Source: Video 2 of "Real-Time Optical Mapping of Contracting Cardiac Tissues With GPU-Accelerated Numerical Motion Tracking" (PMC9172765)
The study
The authors test five open-source optical flow algorithms, run on a graphics processor, for tracking and compensating tissue motion in fluorescence videos of contracting hearts and cardiac cell cultures, without drugs that block contraction.

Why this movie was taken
It compares the algorithms on one recording of an isolated rabbit heart during ventricular fibrillation, stained with the voltage-sensitive dye Di-4-ANEPPS (fluorescence falls when tissue depolarizes). Basler camera, 500 fps, 320 × 440 pixels. Columns, as labelled: Original (no motion compensation), then compensated with Farnebäck, NVIDIA, LK (Lucas-Kanade), TV-L1 and Brox. The top row appears to be the grayscale video. The bottom row appears to be the same data normalized pixel by pixel over time (0.5 s sliding window in the matching figure); in these maps, darker means depolarized where the signal is free of motion artifacts. Playback speed, scale and elapsed time are not given. The file has no descriptive caption; it was identified from the text and labels.

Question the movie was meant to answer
How do the video and the normalized maps compare without motion compensation and with each of the five algorithms?

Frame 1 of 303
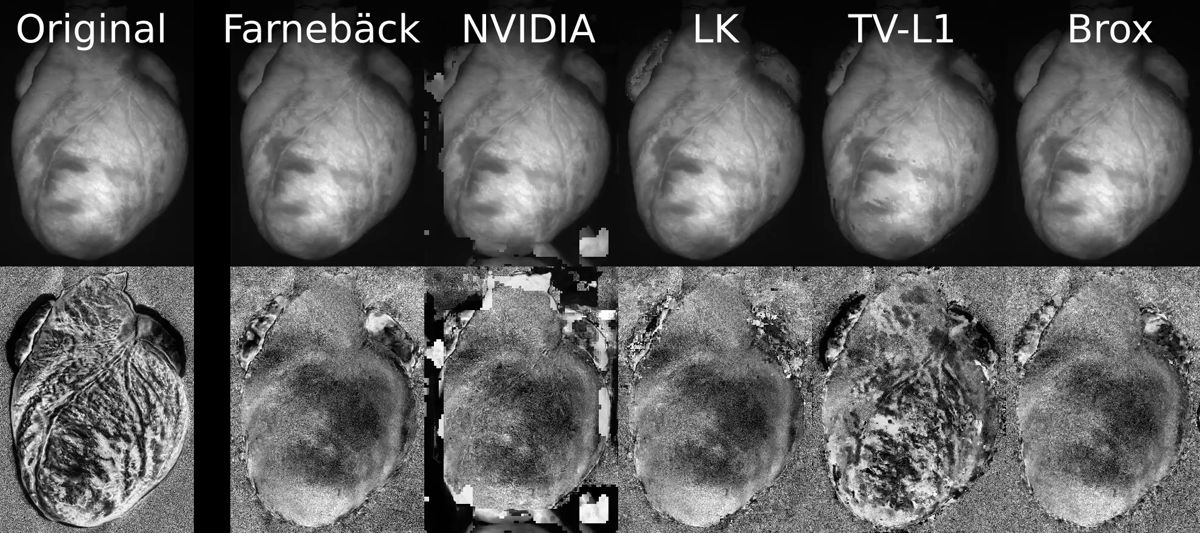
This is an isolated rabbit heart in ventricular fibrillation: the ventricles taper to the apex, coronary vessels run over their surface, and the atrial appendages flank the outflow region at the base, where outflow-tract muscle passes into the roots of the great vessels. Normally, one wave of depolarization from the conduction system sweeps the ventricles each beat; sodium and then calcium channels open, calcium release engages myosin, and the walls squeeze together. In fibrillation, waves that probably re-enter recovering muscle replace that order, so regions contract out of step and pumping fails. Di-4-ANEPPS in the cell membranes dims as myocytes depolarize, but contraction is not blocked, so moving tissue also changes each pixel's brightness. The experiment asks which algorithms can separate the two.

At this instant the ventricular surface is probably split between excited and resting or recovering muscle. The Farnebäck, NVIDIA, LK and Brox maps share a broad dark, probably depolarized territory across the mid-ventricle, with a paler band along one lateral wall and paler muscle toward the apex. Their agreement argues against tracking errors peculiar to one algorithm. It does not exclude shading as the wall moves relative to the lamps, which persists after tracking in other contracting rabbit hearts [PMC7264405]. Without compensation, the muscle shows relief-like streaks along vessels and edges, the mark of textured tissue shifting under fixed pixels; TV-L1 keeps much of this mottling. The atrial appendages remain patchy even after compensation, so their electrical state cannot be read. One frame cannot show wave direction or re-entry.

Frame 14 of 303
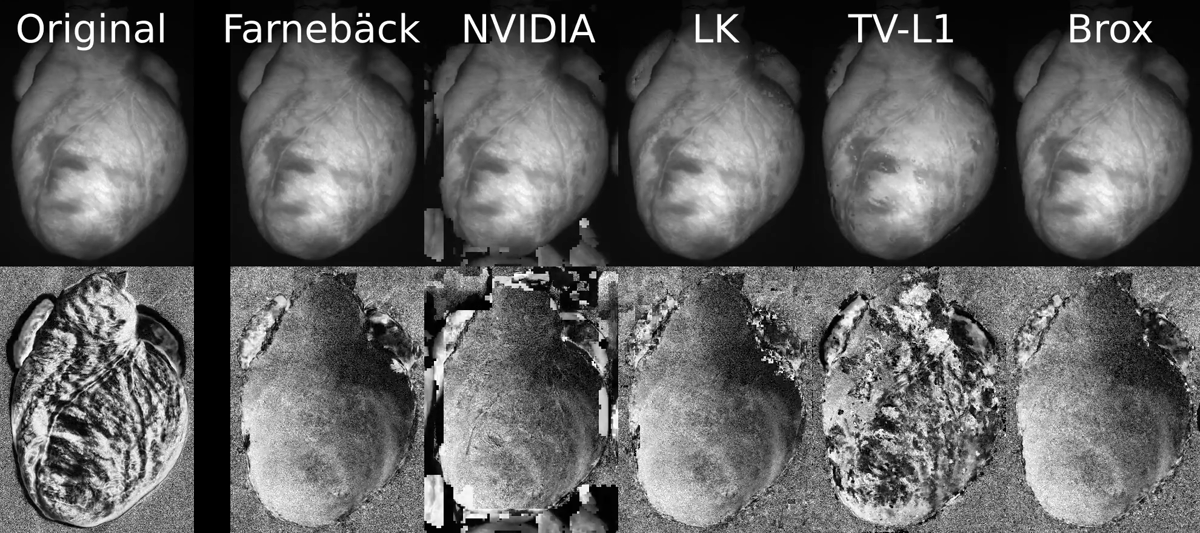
The mid-ventricular muscle is recovering, while the base dims too slowly to be read as a wavefront. In the Farnebäck, NVIDIA, LK and Brox maps, the broad depolarized territory fades gradually, leaving a small darker island toward the apex, as expected while potassium currents repolarize the myocytes. Meanwhile the basal wall beside one atrial appendage darkens steadily, most strongly at the end.

That darkening begins near frame 3 in the outflow region and along the adjacent wall almost together and takes some 10 to 15 frames. No ventricular muscle shows an abrupt fall in this interval, although the sodium-driven upstroke should be abrupt. Shading as the moving wall tilts relative to the lamps, an effect that survives tracking in other contracting rabbit hearts [PMC7264405], therefore probably contributes, and basal excitation is not established. The outflow region joins outflow-tract muscle to the roots of the great vessels, and the two cannot be separated here.

Contraction continues too: without compensation, one appendage flips from dark to bright and the streaks over the ventricle rearrange, hiding the recovery. TV-L1 breaks into new patches that do not match the other four maps.

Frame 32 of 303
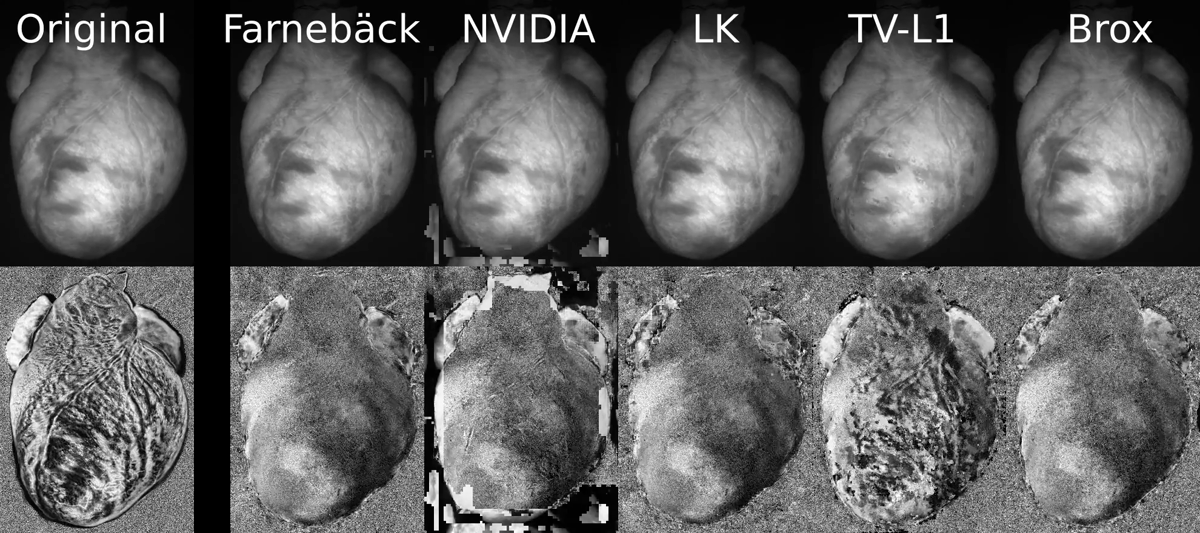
Much of the mid-ventricle depolarizes almost at once, beside a lateral wall that is already darkening. In the Farnebäck, NVIDIA, LK and Brox maps, the dark basal territory extends along the wall below the adjacent appendage. Its lower part falls over about 7 frames from frame 17. The mid-ventricle then darkens around a paler island between about frames 20 and 24, each site taking only 3 to 5 frames. That abruptness fits sodium-channel upstrokes, and muscle toward the apex on the far side follows a few frames later.

The lateral wall leads, so excitation could have entered from it. Its darkening is slower and continues the gradual dimming of the base and outflow region, so part is probably motion-related shading, and a single base-to-apex front is not secure. The near-simultaneous mid-ventricular upstroke also fits a wave surfacing from deeper muscle. The opposite lateral wall and a patch near the apex stay palest, so activation remains uneven. By the end the base has returned to mid-grey and the upper mid-ventricle lightens a little, while the lower lateral wall is still darkest. No closed circuit is visible.

Without compensation, motion streaks still hide this sequence; TV-L1 remains mottled.

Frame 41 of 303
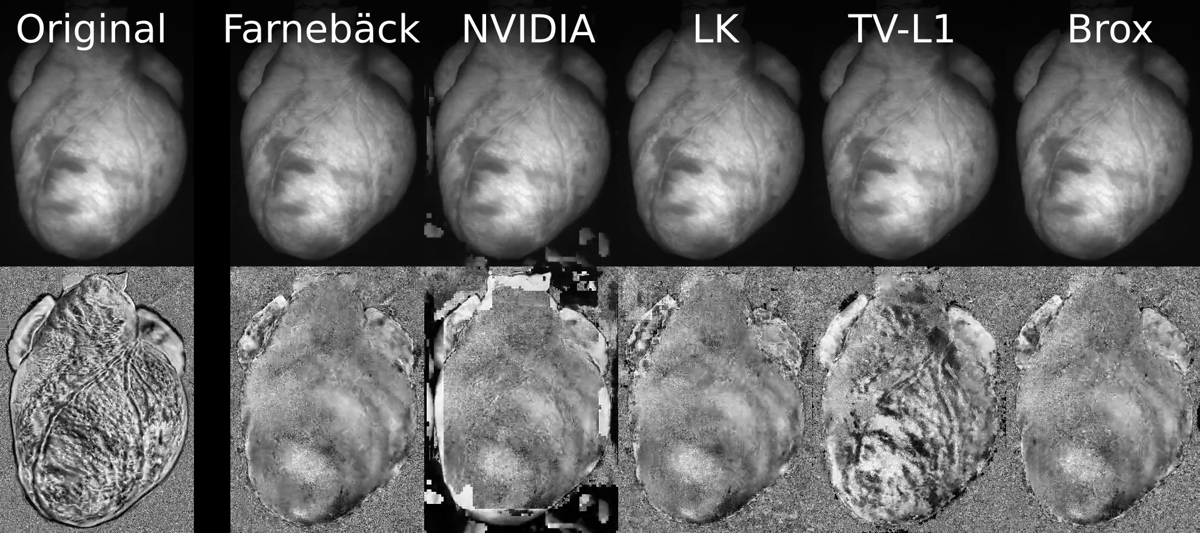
The muscle excited in the last interval is now repolarizing, while the opposite lateral wall dims slowly. In the Farnebäck, NVIDIA, LK and Brox maps, the dark mid-ventricle and its adjacent lateral wall lighten, and the paler island widens. Potassium current is probably restoring the resting potential there, letting sodium channels recover and making this muscle excitable again.

The opposite wall, pale until now, fades toward mid-grey, mostly late in the interval. No sharp front crosses it, and the dimming is far more gradual than the upstrokes just seen in the mid-ventricle. Motion-related shading is therefore the likelier cause, although weak or deeper activation cannot be excluded. The apical patch is still pale, so the passing wave left no clear sign of exciting it, perhaps because it was refractory or poorly reached.

Without compensation, the streaks become finer but still follow vessels and edges; TV-L1's coarse patches show no matching recovery.

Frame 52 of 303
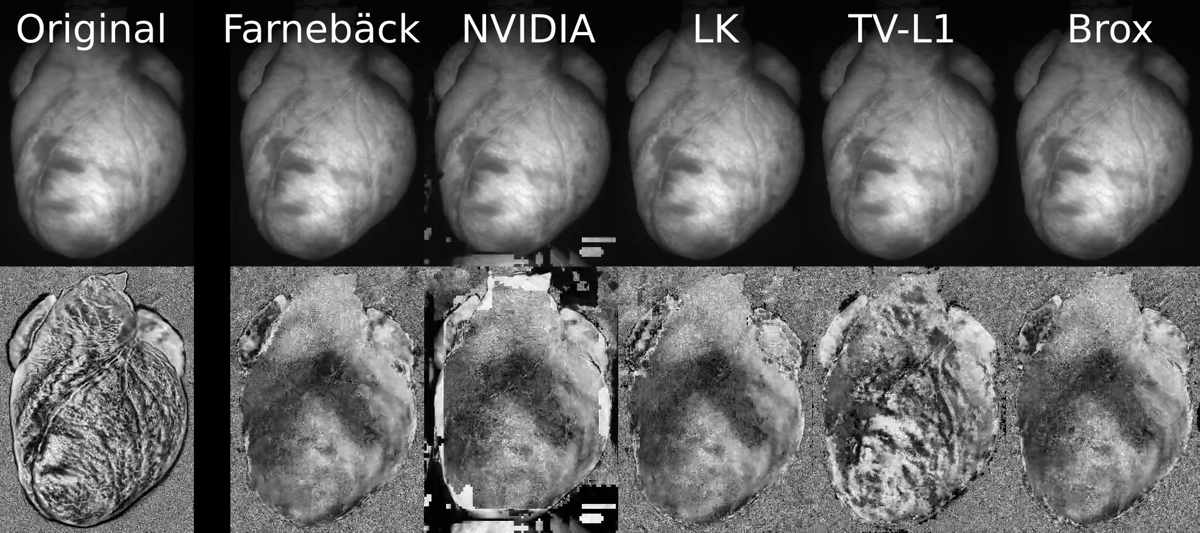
Most of the ventricle finishes recovering, then a new depolarization takes hold in upper mid-ventricular muscle. In the Farnebäck, NVIDIA, LK and Brox maps, the base, mid-ventricle and one lateral wall lighten slowly. A faint dark band then appears below the base and within about two frames deepens into an arch, with limbs reaching down both sides around paler central and apical muscle. Slow lightening followed by abrupt darkening fits gradual potassium-driven repolarization, then a rapid upstroke as sodium channels open in muscle that has regained excitability.

Muscle nearest the great vessels stays pale, so this wave does not visibly enter from the base. It may have surfaced from deeper muscle or re-entered along an unseen path; no closed circuit is visible. The lateral wall that had begun to dim keeps darkening smoothly right through this interval, ahead of the arch limb beside it. Weak early activation could do this, but so gradual a change fits motion-related shading better.

TV-L1 now darkens partly in the same region, through its mottling; without compensation, streaks coarsen and hide the arch.

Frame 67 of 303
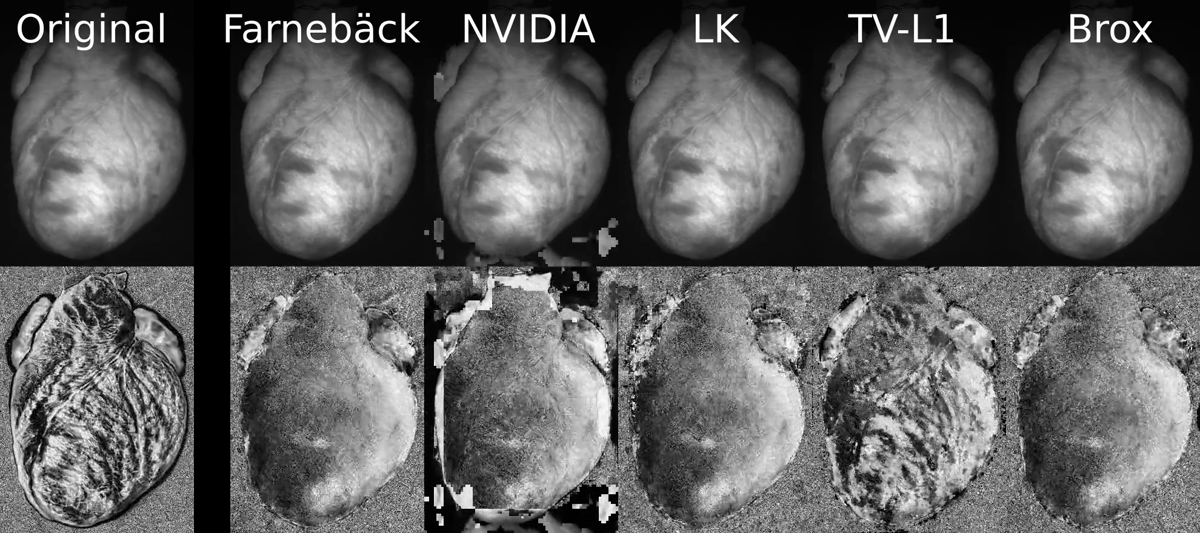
The wave closes over the muscle inside the arch, then the ventricles repolarize from one side. In the Farnebäck, NVIDIA, LK and Brox maps, the pale central muscle darkens abruptly, along with much of the muscle toward the apex; a separate island appears inside the arch near frame 53, just before the gap fills. Such fast filling fits converging limbs or a wave surfacing from below, and the island leans toward the latter. Recovery is slower: the lateral wall that largely escaped darkening brightens first, beginning below its appendage, and lightening then spreads inward and at the apex while the opposite side stays darker. Neighbouring myocytes are therefore probably at different stages of refractoriness, which can let fibrillating waves persist.

As mid-ventricular muscle recovers, the outflow region and nearby base shift from pale to mid-grey. The outflow region dims gradually, trailing the ventricular excitation, so motion-related shading after contraction is more likely than a new wave there. A small bright spot toward the apex stays put through excitation and recovery, probably residual motion or surface contrast.

TV-L1 fades only partly through its mottling; uncompensated streaks hide the sequence.

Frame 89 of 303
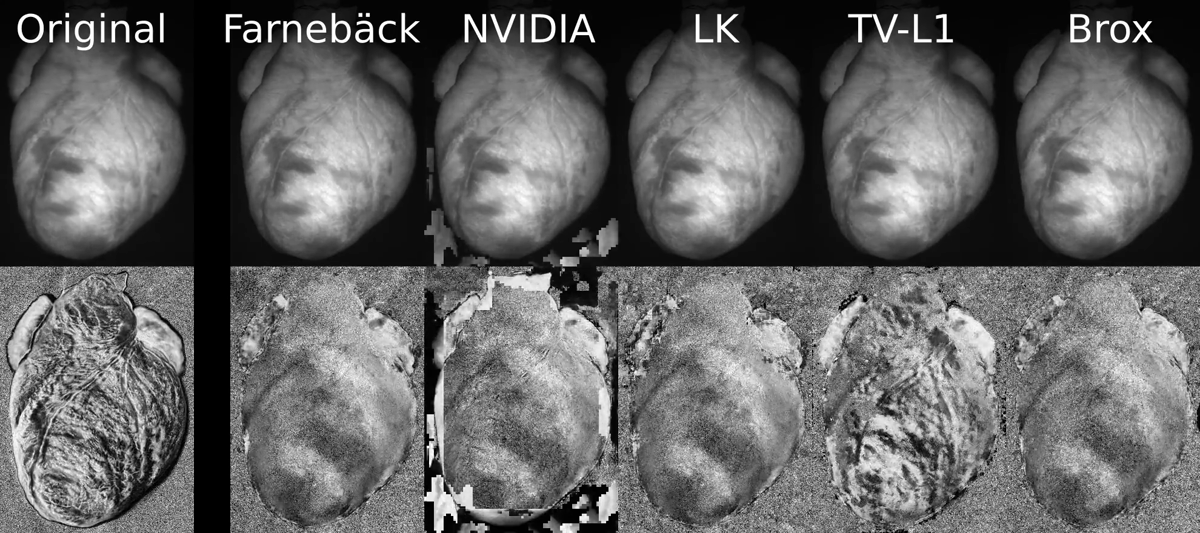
Most of the ventricular surface finishes repolarizing, then a new depolarization sweeps obliquely from one side of the mid-ventricle to the other. In the Farnebäck, NVIDIA, LK and Brox maps, recovery spreads across the mid-ventricle and toward the apex until the darkest remnants are a small central island, an apical one and the wall beside it. Beside the long oblique coronary vessel, on that late-recovering side, muscle darkens at about frames 79 to 80. The change reaches the centre by about 83 and the opposite mid-ventricle and lower wall by about 84. It travels as slanting bands that partly merge into a territory from the mid-ventricle toward the apex. Pale muscle persists above it and in a patch near the apex, while the previously bright lateral wall dims to mid-grey.

The order shows spread across the surface rather than unrelated patches. Uneven refractoriness probably splits the front into bands and leaves upper lateral muscle almost unexcited. The wave's source is unseen: it could have come round the late-recovering wall or surfaced near the vessel. I see no completed rotation.

Without compensation, streaks still dominate; TV-L1 lightens and then darkens only partly in step, and its patches obscure the bands.

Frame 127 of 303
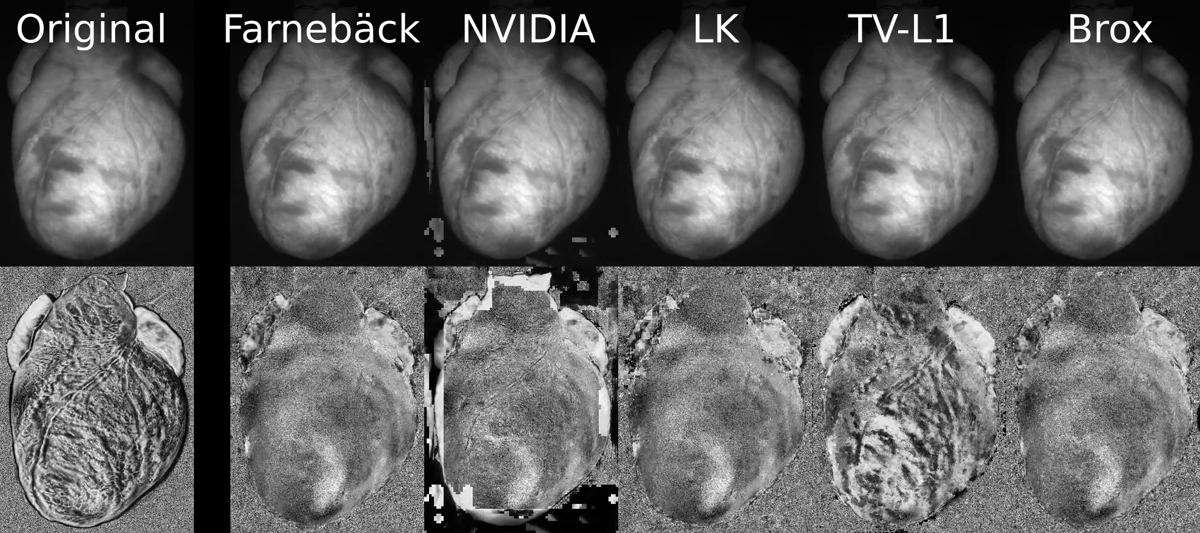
The ventricles pass one depolarization toward the apex, then re-excite the muscle behind it in the opposite direction. In the Farnebäck, NVIDIA, LK and Brox maps, the slanting bands gather into a dark territory that moves apically and spreads into the previously pale apical patch, while the mid-ventricle repolarizes behind it. That patch is therefore excitable; its earlier pallor was probably temporary refractoriness or poor access.

The recovered mid-ventricle then darkens abruptly in a hook around a paler core. It darkens first along both sides of the mid-ventricle at about frame 108, then baseward, reaching upper muscle by about 113 and the base by about 117. This baseward order argues against a wave descending from the faint band seen earlier below the base. The apical wave turning back or activation from deeper muscle fits better; no complete rotation is visible. The hook fades more slowly, and a bright, repolarized crescent remains toward the apex.

The outflow region darkens only after the hook has formed, as the ventricle recovers. This delayed, smooth dimming again suggests shading that follows contraction rather than a basal wave.

TV-L1 partly follows the hook; uncompensated streaks hide it.

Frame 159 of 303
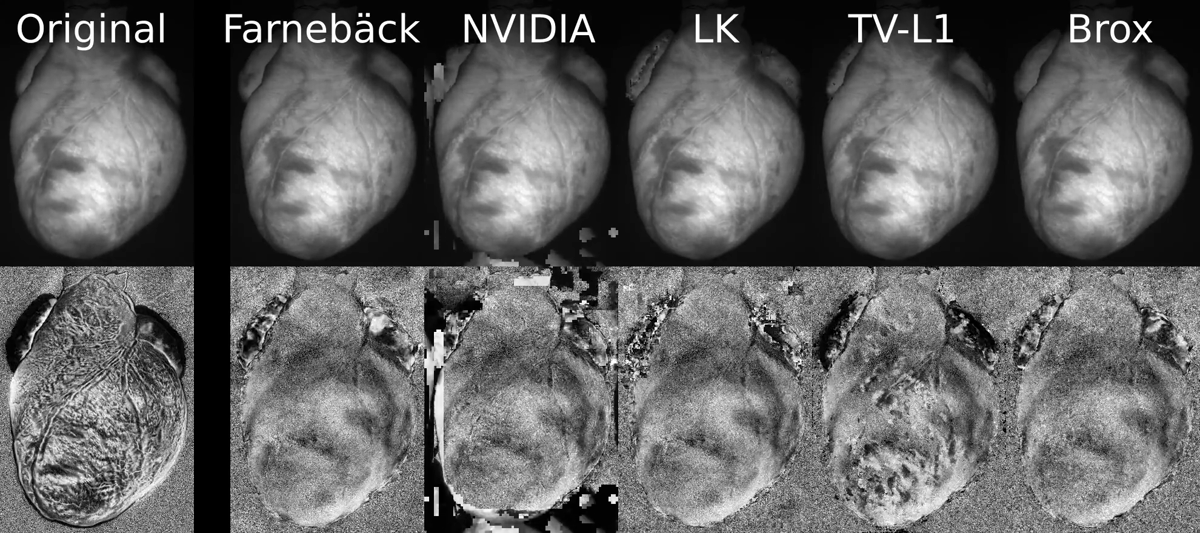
The ventricles launch a new depolarization from one side, and it travels most of the way around recovered muscle. In the Farnebäck, NVIDIA, LK and Brox maps, the hook's muscle first repolarizes. At about frames 135 to 137, muscle beside the oblique coronary vessel, the apical margin on the same side and a compact spot between mid-ventricle and apex darken almost together. Apical muscle fills, and darkness crosses the upper mid-ventricle near 141 and the base near 146 as the centre stays pale. Finally, the band weakens and dark muscle curves down the opposite wall from about 157.

This ordered sequence is the strongest hint of rotation so far: the front probably follows muscle as it regains excitability. The path does not visibly close, however. Because several places start nearly together, the wave probably did not spread from the spot alone; it may have arrived from the unseen side of the wall or surfaced from within it.

Both appendages flip from bright to dark without compensation, probably because atrial contraction moves them; their compensated signals stay unreadable. TV-L1 still fragments the ventricular wave.

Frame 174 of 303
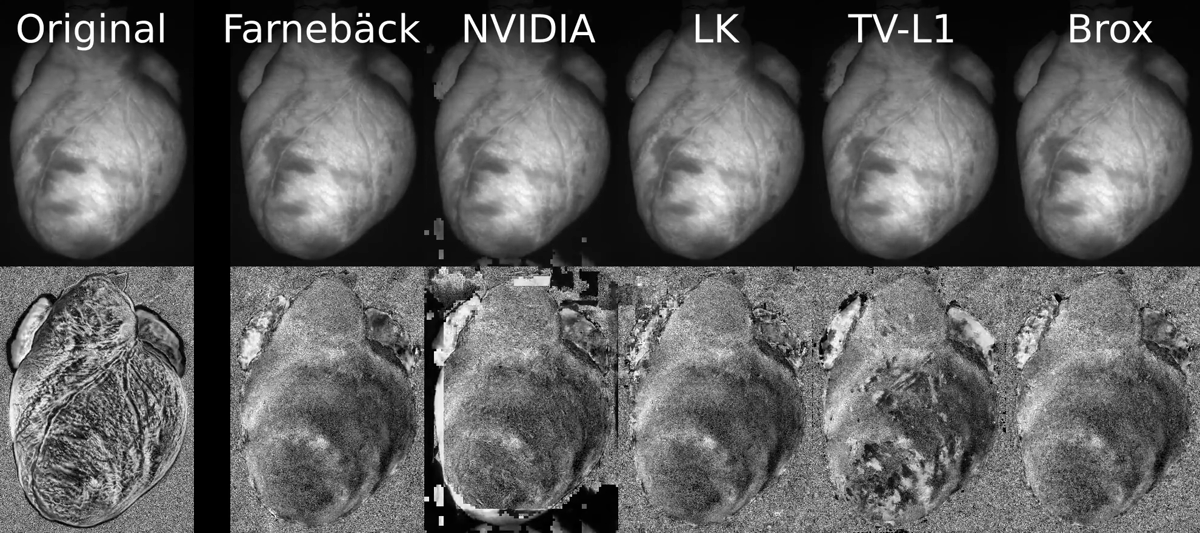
The ventricles carry the depolarization back into apical muscle where the last sequence began, completing about one turn in activation order. In the Farnebäck, NVIDIA, LK and Brox maps, the lateral limb quickly broadens into a dark territory that fills recovered mid-ventricular muscle, crossing the centre at about frames 163 to 167. Its basal edge then pales as darkness shifts apically, and muscle toward the apex darkens last, near 171, while the mid-ventricle slowly fades to mid-grey.

The apical muscle that darkened near frame 136 is thus excited again about 35 frames later, after base, opposite wall and centre. Its myocytes had time to repolarize and regain sodium-channel availability. One ordered turn strengthens the hint of re-entry but does not show a stable rotor. Islands near the earlier starting site darken ahead of the main front, across paler muscle, so a wave surfacing from within the wall could also excite them. The small bright spot persists here, still probably residual motion or surface contrast.

TV-L1 follows both regions in fragments. Without compensation, streaks largely hide the wave, and the appendages flip back toward bright, consistent with continuing atrial movement.

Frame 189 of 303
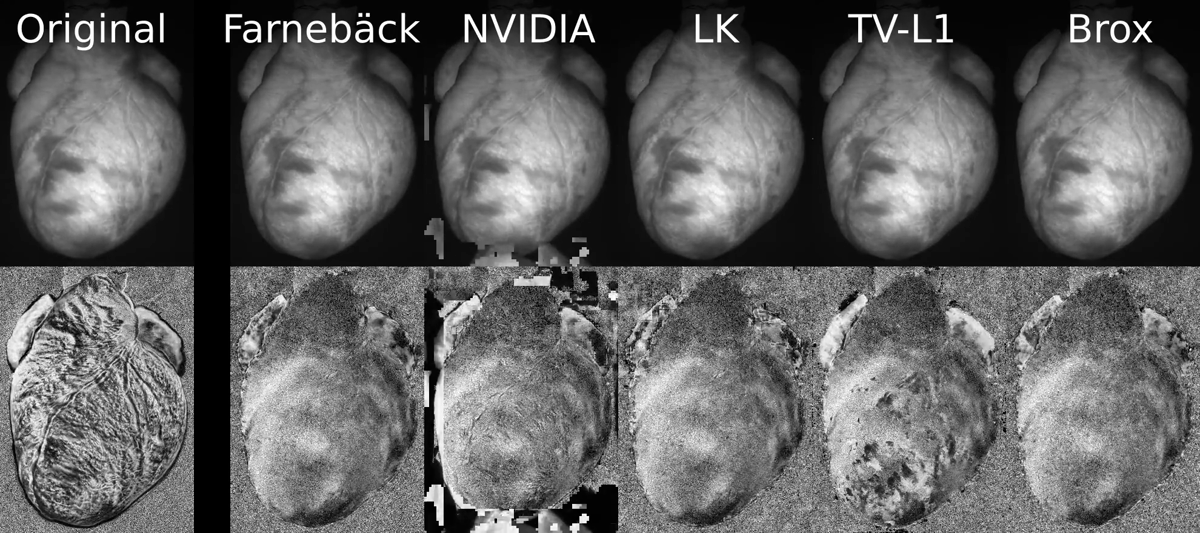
The ventricles are repolarizing across nearly the whole visible surface, without a new front entering the recovered muscle. In the Farnebäck, NVIDIA, LK and Brox maps, the mid-ventricle lightens steadily, and most apical muscle follows. Darkness persists longest along one lateral wall, broken into curved bands, and at the apical margin. Potassium currents are probably restoring the resting potential, with the late wall activated later or having longer action potentials. That wall could delay or block the next wave while the rest is excitable again. The expected next turn of a rotation has not appeared, so the hint of a circuit gains no support here.

The outflow region and adjacent base again darken while the ventricle brightens. The outflow is darkest near frame 186, about 11 frames after the ventricle, so it trails ventricular excitation rather than opposing it. Scattered light would follow without delay, whereas contraction follows excitation, so motion-related illumination fits better; late excitation of outflow-tract muscle remains possible.

TV-L1 recovers in the upper ventricle but keeps apical patches; uncompensated streaks hide the recovery.

